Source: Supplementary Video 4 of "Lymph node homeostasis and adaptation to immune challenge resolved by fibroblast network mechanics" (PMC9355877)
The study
The authors ask how mechanical forces are handled in mouse lymph nodes at rest and after immunization. They study fibroblastic reticular cells (FRCs), which form a connected cellular meshwork through the node, and cut connections in this meshwork with a laser in live tissue slices.

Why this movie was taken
It is one of a set of cuts made at different times after immunization; this one is day 3 after injection of ovalbumin in incomplete Freund's adjuvant. The tissue is a live 200 µm slice of lymph node from a Pdgfra-mGFP-CreERT2 mouse. Green is membrane-targeted GFP in FRCs; other cells are unlabelled. Single panel, single optical plane. The yellow line labelled 1 marks the cut site; the pulsed laser (760 nm) cuts there about 1 s after imaging begins. About 0.52 s per frame, 50 frames, about 25 s in all. Scale bar 10 µm.

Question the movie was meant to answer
What happens to the FRC network around the cut, and how far, how fast and in which directions does any movement occur?

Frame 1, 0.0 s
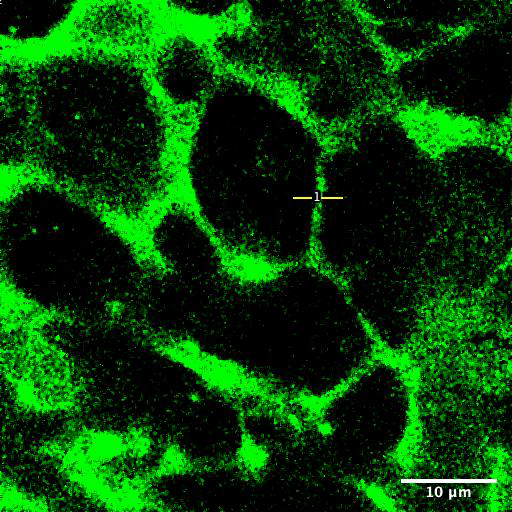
Fibroblastic reticular cells (FRCs) join through their processes into a continuous scaffold, with membrane GFP outlining thick cell bodies and branches linked by much thinner strands. The dark spaces, the central one about 13 by 18 µm, are not empty: they are probably packed with unlabelled lymphocytes, several per gap. In lymph nodes generally, FRCs ensheathe collagen-rich conduits, guide lymphocyte migration and pull on one another through actomyosin. Dendritic-cell CLEC-2 binding podoplanin can relax that contractility, helping the node swell. At day 3 after immunization the packed, expanding lymphocyte population probably stretches the network as well.

The cut will test how much tension one connection carries. If the strand is under tension, its ends and attached junctions should spring apart, with initial speed reflecting tension relative to local drag; if it is slack, little should move. Matrix inside the strand could also bear load.

The network is still intact. The target, roughly 1 µm thick and 12 µm long, runs unbroken and nearly straight from a broader FRC branch to a three-way junction, which a second thin strand links to the next node. That straightness fits tension but does not prove it, since crowded cells on both sides could hold it in shape. In one optical plane, it may also be a thin sheet seen edge-on.

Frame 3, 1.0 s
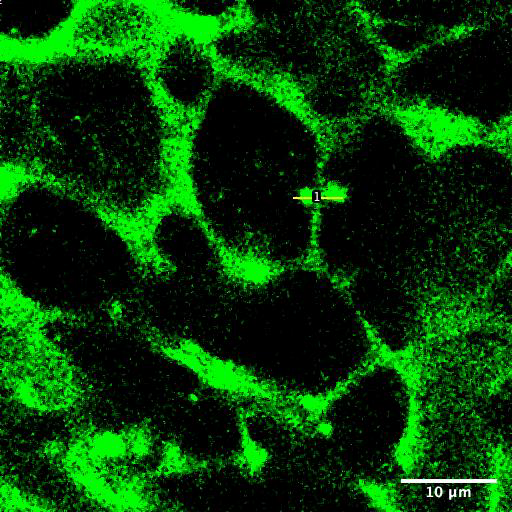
The laser is now delivering its energy to the FRC strand, and the network has barely begun to respond. At 0.5 s the strand was still continuous. At 1.0 s a burst about 5 µm wide spans the cut line, reaching well into the lymphocyte spaces on either side of the 1 µm strand. That makes it most likely laser-induced light or emission from damaged material rather than GFP-bearing FRC membrane. Tightly focused pulses probably ionise and break up membrane, cortical actomyosin and any matrix in the strand, but the burst hides whether it is fully severed.

The two stubs remain aligned and nearly straight. The three-way junction, some 7 µm along the strand, sits only about 0.1 µm farther from the cut, and the broader branch at the other end has moved no more than that; both shifts are close to what can be resolved in one frame. More distant FRC nodes hold their positions. Thinner strands look fainter and patchier, which could be a slight focus shift or early bleaching. So there has been no abrupt spring apart in this first image of the cut, and stored tension has no clear readout yet: any release must be small or slow enough to show only over the next seconds.

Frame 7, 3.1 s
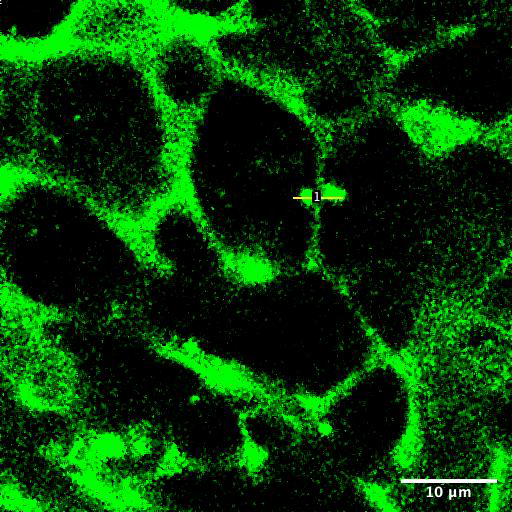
The FRC network has begun to recoil, slowly and in both directions away from the cut. By 3.1 s the three-way junction lies about 0.3 µm farther from the cut than before the laser fired, and the broader branch at the other end has moved about 0.2 µm the opposite way. Opposite movement along the strand's axis is what released tension would produce; tissue drift would carry both ends the same way. Thick FRC struts elsewhere stay within about 0.1 µm, so the response is local so far.

The motion is slow, roughly 0.1 µm/s at each end. In other tissues, the first recoil speed scales with the tension held before the cut (PMC10366990), but it also depends on drag, and FRCs squeezed between lymphocytes may be heavily damped. Low tension, strong drag, or both could set this pace.

Both stubs are still nearly straight and aligned, and the laser-induced signal stays on the cut line at similar width and brightness. It could be damaged, fluorescing material or continued exposure. No gap can be seen beneath it yet, so some cortex or matrix may still bridge the site and slow the release.

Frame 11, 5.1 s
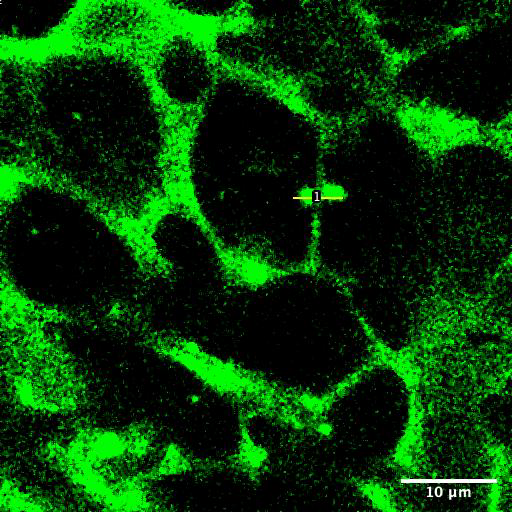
The recoil is building up as the FRC network relaxes away from the cut. By 5.1 s the three-way junction has moved about 0.5 µm from its starting place and the branch on the opposite side about 0.3 µm, so these two attachments of the strand have separated by roughly 0.8 µm in 4 s. The junction's mean speed since the cut is about 0.11 µm/s. That steady, opposed movement means the strand was carrying tension, though its slowness means little tension, much drag, or both.

The junction does not move alone. The thin arm joining it to the neighbouring FRC body shifts with it, and the edge of the next lymphocyte-filled space is pushed in by a similar amount, as if the cut strand had been holding this corner of the mesh outward. The FRC body itself moves only about 0.2 µm, and larger struts hold, so the arm probably pivots about that body. The arm was already there before the cut; its clearer look now is frame-to-frame noise or focus rather than growth, which would be implausibly fast.

The laser-induced signal is undiminished and still covers the cut ends, so a partial bridge is possible. The junction's link to the next node stays continuous.

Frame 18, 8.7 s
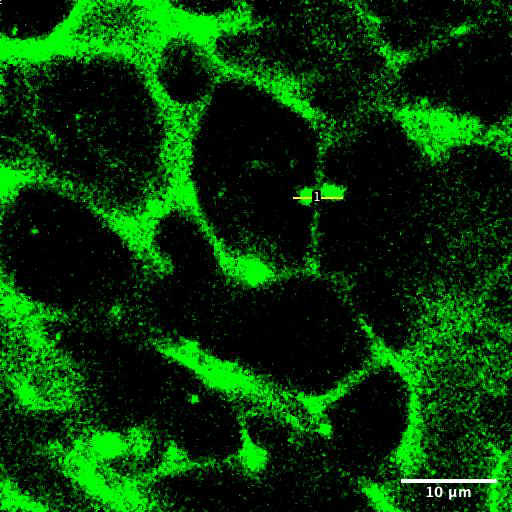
The FRC network is still opening around the cut, but more slowly. By 8.7 s the three-way junction is about 0.65 µm from its starting place, having averaged only about 0.04 µm/s since 5.1 s, against 0.11 µm/s before. The opposite branch remains displaced by about 0.3 µm the other way. A fast-then-slowing approach is the behaviour of an elastic network released against viscous resistance, with packed lymphocytes and the junction's remaining arms probably supplying the drag and the restoring pull.

The cut is also starting to show itself. The stretch of strand next to the cut, on the junction side, has lost much of its membrane-GFP signal relative to the rest of the stub, so the visible stub now ends about 1.3 µm from the cut line. This fits a severed end drawing back, although local bleaching or a shift out of the plane could contribute.

The arm to the neighbouring FRC body keeps moving with the junction, and the next lymphocyte-filled space is narrowed a little on this side. The junction's link to the next node flickers in single frames but persists when its course is followed over several, so it has not snapped and can share the load.

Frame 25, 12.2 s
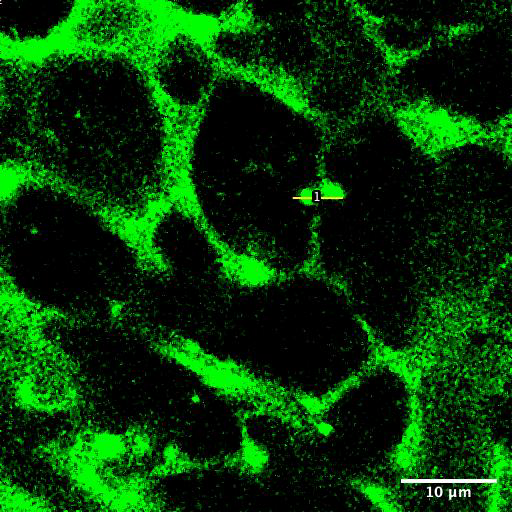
The severed FRC strand now shows its loose end. By 12.2 s the junction-side stub stops about 2 µm from the cut line, with an empty stretch between it and the laser-induced signal where the strand ran unbroken before. This makes a GFP-bearing bridge in this plane unlikely, though a bare matrix strand would be invisible.

The slow viscoelastic retraction continues. The three-way junction is nearly 0.8 µm from its starting place and the opposite branch about 0.4 µm the other way, so the strand's attachments have separated by some 1.2 µm. The cut end has withdrawn more than the junction has moved, so the stub itself appears to have shortened, as a released elastic process would, unless its tip has tilted out of the plane or bleached. The stub also bends slightly, which fits a process no longer pulled taut.

Thick FRC struts and distant nodes stay within about 0.1-0.2 µm, so the network absorbs the loss close to the cut. The laser-induced signal has stayed behind while the stub has left it, which favours damaged, fluorescing debris. It has not enlarged, so an expanding gas bubble has no support; part of it has shifted only about 0.2 µm toward the branch.

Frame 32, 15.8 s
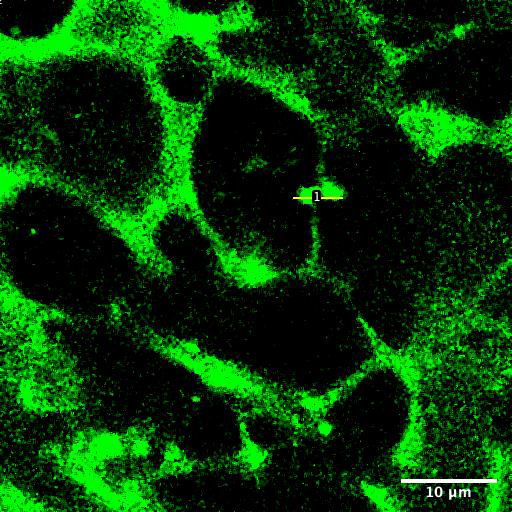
The FRC network is creeping toward a new balance with the cut strand out of action. By 15.8 s the three-way junction is about 0.9 µm from its starting place and the opposite branch about 0.4 µm the other way, but each now moves only about 0.03 µm/s or less. Most of the releasable tension around this strand has therefore been spent, or taken up by the junction's other arms.

The geometry around the cut shows where it went. The central lymphocyte-filled space has lengthened along the cut strand, while the space beyond the junction has become shallower, since its near margin moved with the junction and its far margin stayed put. Both margins of the displaced branch moved, so this is real translation of the FRC rather than fading of one edge. The lymphocytes themselves are unlabelled, so whether they resist, rearrange or simply deform is unseen.

The junction-side stub is straighter in this frame but still ends about 2 µm from the cut line. The branch-side stub reaches close to the stationary laser-induced signal, so its own cut end remains hidden. The junction's link to the next node persists without its ends separating.

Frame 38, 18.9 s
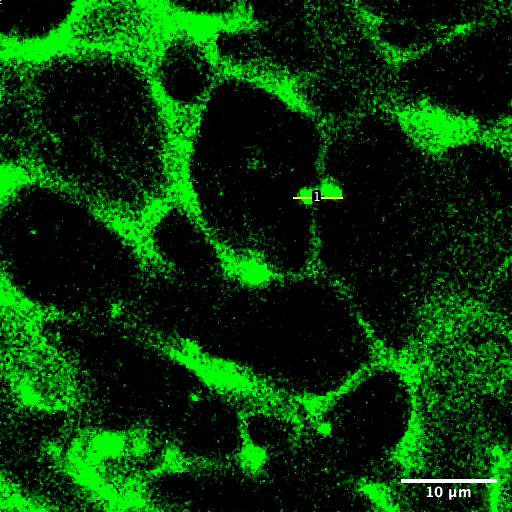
The recoil is nearly exhausted, and the FRC scaffold holds its displaced shape nearly 18 s after the cut. From 15.8 to 18.9 s the three-way junction and the opposite branch each move by less than about 0.1 µm, leaving them about 0.9 and 0.5 µm from where they began. Nothing pulls them back, so over this time neither the other arms nor the packed cells reverse the release, and there is no sign of the FRC re-tightening or bridging the wound.

The stubs have lost their alignment. The junction-side end stops about 2.4 µm from the cut line, and its granular look at 18.9 s is a thin, noisy process rather than a further break. The branch-side stub meets the laser-induced signal slightly to one side of its old course. Two ends that no longer point at each other are what a severed strand should show, because a strand still carrying load would keep them in line.

The laser-induced signal keeps its two lobes and its place while the stub has withdrawn, which fits damaged, fluorescing residue. Low tension and strong local drag both remain possible reasons for so slow and small a release.

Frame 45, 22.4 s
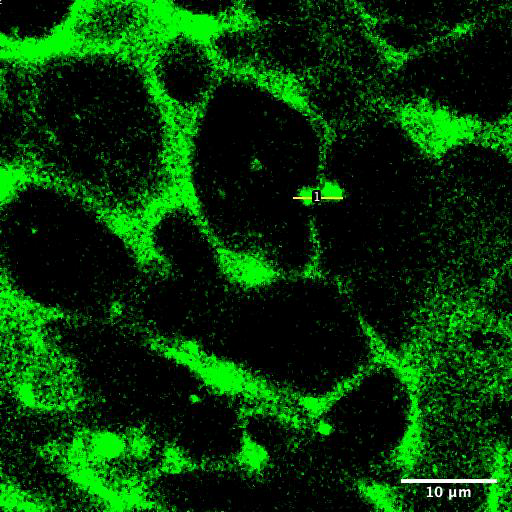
The FRC network is still yielding slightly, about 21 s after the cut. By 22.4 s the three-way junction is about 1.0 µm and the opposite branch about 0.5 µm from their starting places, each gaining only about 0.02 µm/s. The strand's two attachments, originally about 16 µm apart, have now separated by some 1.5 µm. Slow residual creep of this kind is expected when an elastic mesh drags through crowded, viscous surroundings, or when the remaining arms stretch gradually under added load.

The junction-side stub is distinct again but ends about 2.8 µm from the cut line, so its end has drawn back farther than the junction. The branch-side stub runs clearly from its parent branch to the laser-induced signal. The node at the far end of the junction's link has moved only about 0.2 µm, in the same outward sense, showing how strongly the displacement dies away along that arm.

My opening suggestion that the strand was under tension is supported, but the release has been gentle. Lymphocyte expansion stretching the network and podoplanin signalling relaxing FRC actomyosin could coexist at day 3; the movie measures neither.

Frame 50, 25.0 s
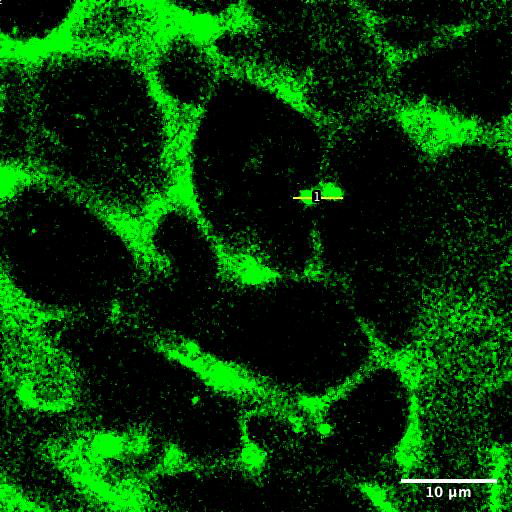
The FRC network ends the recording partly relaxed and still open at the cut, about 24 s after the laser fired. At 25.0 s the three-way junction lies about 1.1 µm, and the opposite branch about 0.6 µm, from where they began, in opposite directions along the cut strand. The junction-side stub now stops about 3 µm from the cut line. Movement has slowed to about 0.02 µm/s, so most of the releasable tension has been spent, though creep has not quite stopped.

Both stubs look fainter at 25.0 s and the branch-side one is hard to follow. Bleaching affects the whole field, but these processes have dimmed more than thin processes farther away, so slackened membrane tilting out of the plane is possible. The junction's link to the next node is still there in the last frames and its far end is nearly in place, so it has not ruptured.

The laser-induced signal remains while the stub has left it, which fits damaged, fluorescing material rather than continuing exposure. The strand was therefore probably severed and had been under tension, but the release was slow and local. Low FRC tension at day 3 or strong restraint by packed cells could both explain this; only comparable cuts at other stages can show whether immunization changed it.

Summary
Fibroblastic reticular cells (FRCs) form a connected scaffold around spaces that are probably packed with unlabelled lymphocytes. Actomyosin, matrix and cell crowding can all load such a scaffold, so cutting one strand tests whether it carried releasable tension. At 0.0 s the target strand is intact and nearly straight. By 1.0 s laser-induced signal covers the cut site, and it persists to the end, most likely as fluorescing damaged material.

The network then recoils slowly in both directions. The three-way junction on one side and the broader FRC branch on the other move apart along the strand's axis, quickest in the first 4-5 s and ever more slowly afterwards. From about 8-12 s the junction-side stub visibly ends short of the cut, and the two stubs lose their alignment, so the strand was probably severed. The central lymphocyte space lengthens along the cut strand while the space beyond the junction becomes shallower. Thick FRC struts farther away hold, and nothing reverses the displacement within the recording.

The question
The cut strand was under tension, but released it gently. The junction moves about 0.3 µm by 3.1 s, 0.5 µm by 5.1 s, 0.8 µm by 12.2 s and 1.1 µm by 25.0 s; the branch moves about 0.6 µm the opposite way by the end. Each end starts at roughly 0.1 µm/s and has slowed to about 0.02 µm/s, with most of the junction's movement settling over 6-7 s. The visible stub end withdraws to about 3 µm from the cut line. Movement is mainly along the strand and local: the nearest FRC body moves about 0.3 µm, the next node about 0.2 µm, and structures more than about 16 µm away about 0.1 µm or less.

In the authors' single example cuts at homeostasis, day 0 and day 5, the flanking junctions separate farther at the start: about 0.8-1.2 µm within roughly half a second of the first post-cut image in the first two and more than 2 µm at day 5, against about 0.3 µm here. One cut per stage, with different strand shapes, cannot establish a trend. Independent work in mouse nodes found FRC tension nearly doubled by days 4 and 8 of inflammation, after an early phase in which contractility is relaxed (PMC9355878). A low-tension network at day 3 would fit, but drag was not measured, load may be shared with other arms, and an unlabelled matrix bridge could also slow recoil.

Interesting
First, the junction's arm to the neighbouring FRC body travels about 1 µm at its middle while that body moves only about 0.3 µm. The arm probably pivots and limits the recoil, shifting load onto the body. Confidence is moderate; cutting that arm first and comparing recoil would test it.

Second, the junction-side stub's end withdraws by more than its junction moves, so the stub seems to shorten by 1-2 µm. Elastic retraction of FRC membrane and cortex could do this, perhaps sliding along the matrix core; tilting out of the plane or local bleaching is also possible. The stubs and the near part of the junction's link lose about 40% or more of their signal, more than the far part of the link, so the fading is not uniform bleaching. Confidence is low to moderate; fast z-stacks with a collagen or conduit label would separate these and reveal any surviving bridge.

Third, faint GFP patches persist inside the central lymphocyte space well above its background. The largest becomes more compact, and a smaller one nearer the strand largely disappears after about 18 s. They could be fine FRC processes crossing the plane, moved or tilted as the space deforms, or FRC membrane carried by another cell. Confidence is low; z-stacks with lymphocyte and macrophage labels would distinguish these.

